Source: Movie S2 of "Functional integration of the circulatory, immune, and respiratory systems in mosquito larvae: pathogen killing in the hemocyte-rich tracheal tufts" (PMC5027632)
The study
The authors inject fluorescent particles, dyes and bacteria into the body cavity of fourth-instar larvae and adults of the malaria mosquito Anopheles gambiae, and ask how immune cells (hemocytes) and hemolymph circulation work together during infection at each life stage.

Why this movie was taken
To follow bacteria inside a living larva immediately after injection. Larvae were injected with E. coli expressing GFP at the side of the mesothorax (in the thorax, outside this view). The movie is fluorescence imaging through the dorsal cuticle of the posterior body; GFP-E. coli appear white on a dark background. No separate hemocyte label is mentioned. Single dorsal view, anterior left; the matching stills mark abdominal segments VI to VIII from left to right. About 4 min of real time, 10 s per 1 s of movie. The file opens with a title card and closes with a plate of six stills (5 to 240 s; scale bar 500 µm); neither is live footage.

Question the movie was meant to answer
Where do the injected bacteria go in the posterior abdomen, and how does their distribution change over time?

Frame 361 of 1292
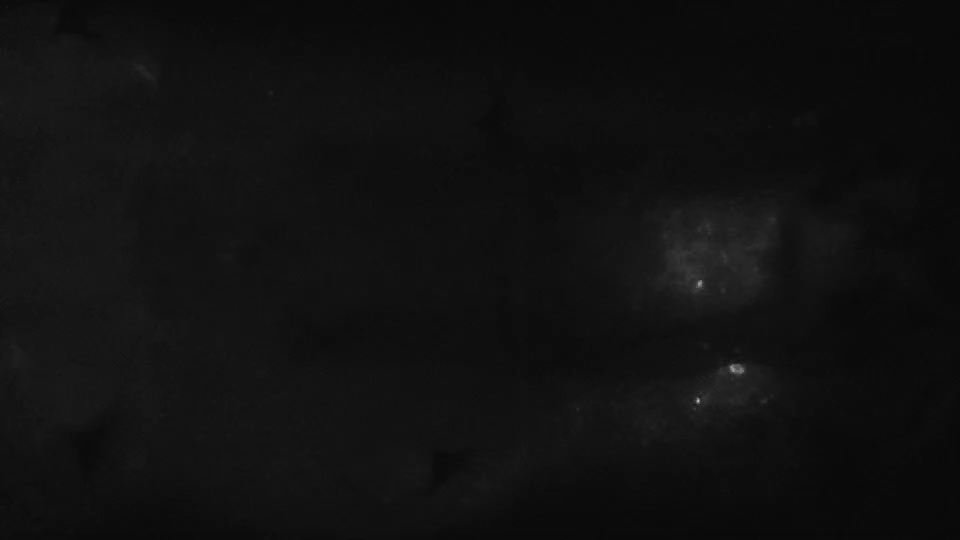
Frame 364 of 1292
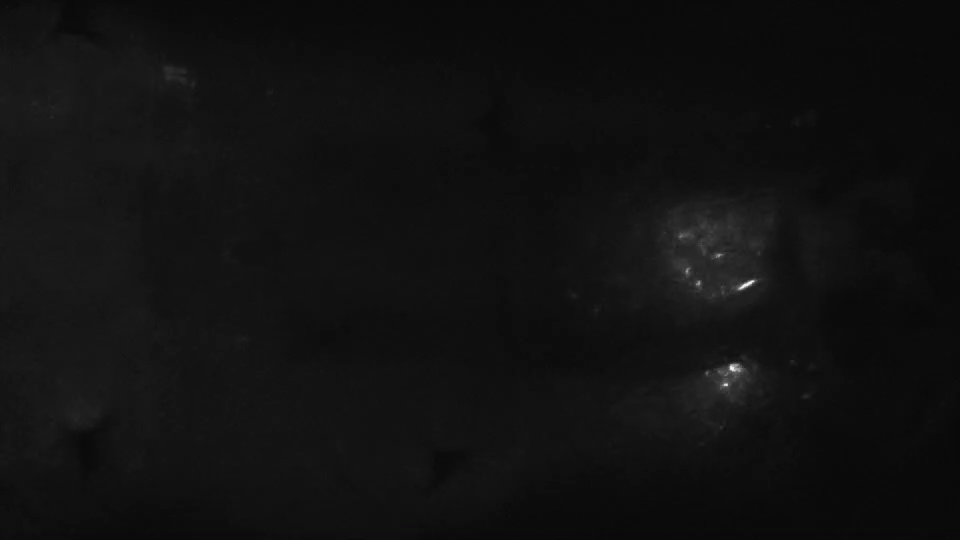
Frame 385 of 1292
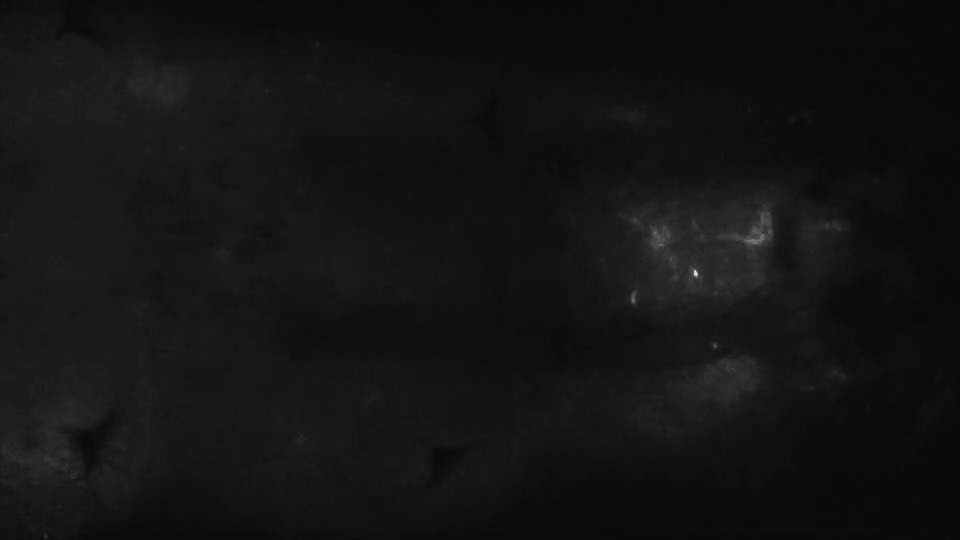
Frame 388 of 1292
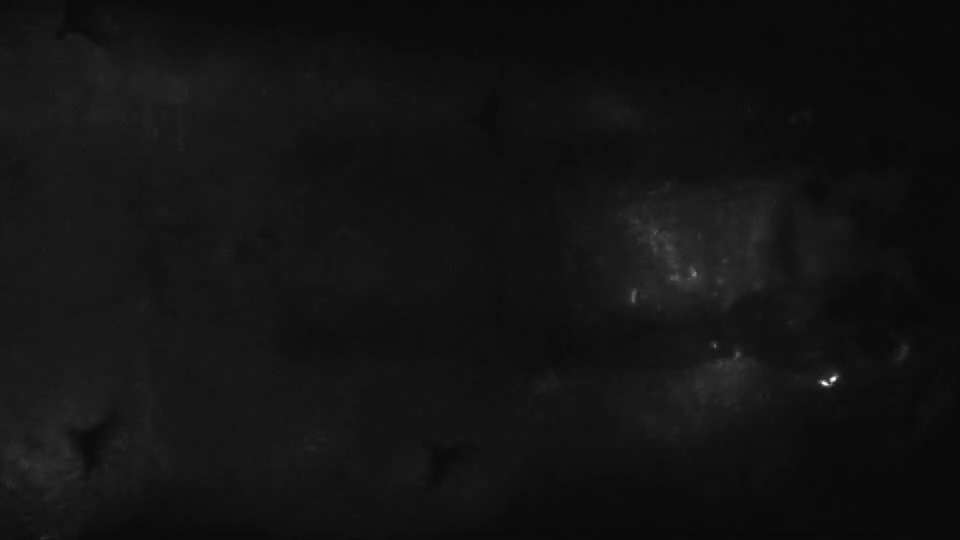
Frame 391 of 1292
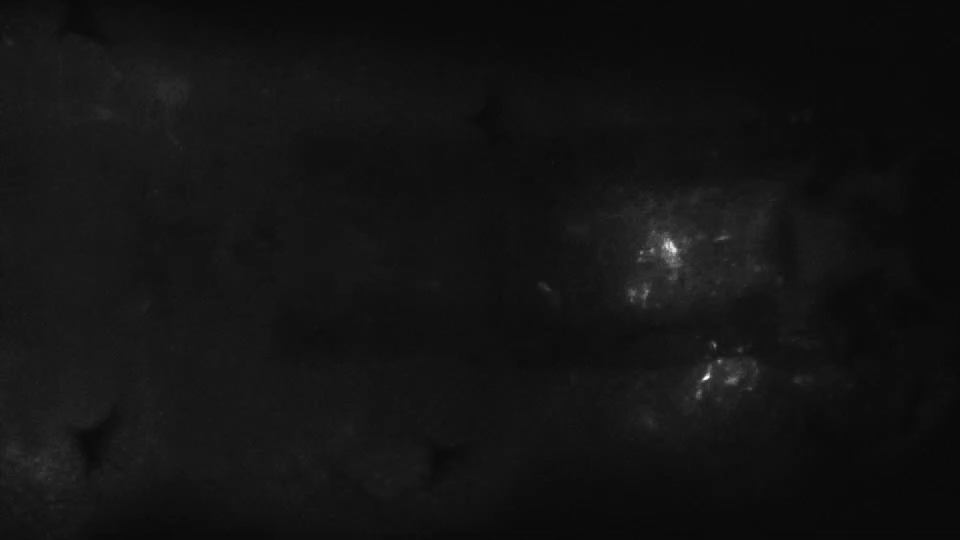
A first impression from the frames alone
The same tissue loads and unloads twice before it holds bacteria. Frames show bright clumps at this site at 361-364, only dim haze at 385-388, and a ring-like outline with clumps at 391-400. The 30 s still shows a bright focus, 436 shows a narrower edge deposit, and 472 onward shows a compact mass that stays. The notes time each loss at one to three seconds. The dark star-shaped cuticle marks in VI and VII stay put, so whole-body displacement is unlikely. Inference: early contact is reversible and becomes firm after about half a minute. Possible causes are receptor engagement by hemocytes, melanin or clot-like glue, bacterial clumping, or a drop in shear as injection-driven flow subsides.

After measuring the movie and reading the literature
Bacterial clump forms, vanishes, then reforms and holds
In one mosquito larva, a clump of injected bacteria built up near the tail, vanished completely within about a second, built up again, shrank partly, and then grew into a lasting deposit; why it was lost, and whether the tissue ever changed its grip, cannot be told from this movie.

Untested first: flow, hemocytes, tracheoles and depth cannot be read from this file, and no second bacterial movie exists. The evidence is one patch in one larva, sampled once per second. Cause is therefore open.

Bacteria injected into the thorax reach the tail end within about 15 s. The first reader saw a flank patch of segment VIII fill and empty twice before it kept its bacteria. One of the two emptyings is complete. The first load peaks at frames 370-379 (up to 906 bright pixels), sits nearly still for about 3 s, then is gone by the next kept frame and stays gone for three. The second peaks at 406 (1005 pixels) and falls to 249 at 415, but returns to 571 one second later. A strip along the upper edge persists, and the lasting deposit grows from it. Later dips of up to about 30% occur; no complete loss recurs.

A splice or exposure step is not the cause of the first loss. Whole-body movement is unlikely: dark marks hardly shift. Both hand-picked neighbouring spots stay visible, although the nearer one dims by about 38%, so slight defocus is not excluded.

Does the tissue become sticky? The measurements disagree. Against it, those two spots are held from about 18 s, and the pooled chance that a new spot is still there ten seconds later is about 0.2 early and late. For it, the flank alone goes 0.07, 0.23, 0.33 in the first 42 s, with only 14, 26 and 15 spots, before falling back to about 0.15, and the loosest arrival setting rises in the pool. I favour loosely detained clumps being swept out, with residue of the second load seeding the deposit. But against a simple early-inflow account, 9 of the 15 largest vanishing clumps in the median patch come after frame 415, and no region gains signal at the second loss.

The paper reports only accumulation. Its 15 s still is the start of the first load and its 30 s still lies inside the second, so the complete loss falls between panels. The title card speaks of phagocytosis within seconds; in this patch the first bright mass was not still there at 22-24 s, so early brightness alone does not show uptake. Uptake by hemocytes is shown at 4 h.

Nearest known work opened: in adults, hemocytes attach to and detach from the posterior heart. What is left is one complete loss of a bacterial mass in a larva: a caution about a published figure and a modest lead, not a demonstrated adhesion switch.

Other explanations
1. Reversible capture becoming firm after about 30 s (first reader), about 25%. For: no complete flank loss after 415; all-spot 3 s survival in the flank 0.37, 0.49, 0.74, 0.86, up to 0.99; flank new-arrival 10 s survival 0.07, 0.23, 0.33 over the first 42 s (small n). Against: all-spot survival recounts survivors and rises in the median patch too (0.50 to 0.94); flank new-arrival survival falls back to 0.14-0.17 afterwards, which a lasting change should not give; 2 of 2 chosen spots are held from about 18 s.
2. Raft or clot carried from the injection, lodged then dislodged, about 10%. For: cohesive for 3 s, collective departure. Against: load 1 is assembled at the site over about 9 s.
3. Focal plane or local tissue movement, about 8%. For: the nearest spot dims about 38% at the loss; load 2's minimum lasts one kept frame and rebounds; some tuft tracheoles move with each heartbeat (about 1.4 Hz in Movie S1 if 30 fps). Against: total absence for 3 kept frames, neighbour spot still visible, median-edge spot undimmed, dark marks still.
4. Melanin or glue making it firm, <2%. Fig 8 shows little or no visible melanin at 4 h.
Where the load 1 material went is unresolved: VI-VII sums rise at the first loss, but were already rising.

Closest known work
PMC5027632 (opened, source): same movie; reports accumulation only. 
Nearest for reversibility: PMC6121077 (opened in passages): adult A. gambiae hemocytes attach to and detach from the posterior heart openings in segment VIII. Same: reversible residence at the posterior heart. Differs: hemocytes not bacteria, adult, no timing after injection. 
PMC3510235 (opened in passages): adult periostial hemocytes take up E. coli within seconds; no bacterial unloading in passages read. 
PMC2944847 (opened in passages): adult abdominal flow is pulsed, about 270-390 um/s, faster during abdominal contractions; a possible sweep mechanism, in adults with beads. 
PMC4317240 (League 2015, larval circulation): probably the best flow reference; not in the open collection, not read. 
PMC5539753, PMC7688319: seen in search only. 
Left as new: one complete loss of a bacterial mass in a larval segment VIII patch, and its absence from the published stills.

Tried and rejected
Focus or drift as the main cause of the first loss: made unlikely, not excluded. Spliced or frozen frames, exposure step: none seen. Rising survival of all visible spots as proof of maturing adhesion: biased by recounting survivors. New-arrival fate at nine settings: pooled values flat or falling from first to last window at the six stricter settings, rising at all three of the loosest; flank alone rises then falls at small n. So this test neither proves nor excludes firming. Tracing lost material by regional sums: inconclusive. Registration of the 'segVII hole' and, in places, 'trunk edge' tiles failed and was not used. An early region cut off the top of the patch and was redone. Synchrony with heartbeat: not testable at 1 s spacing.

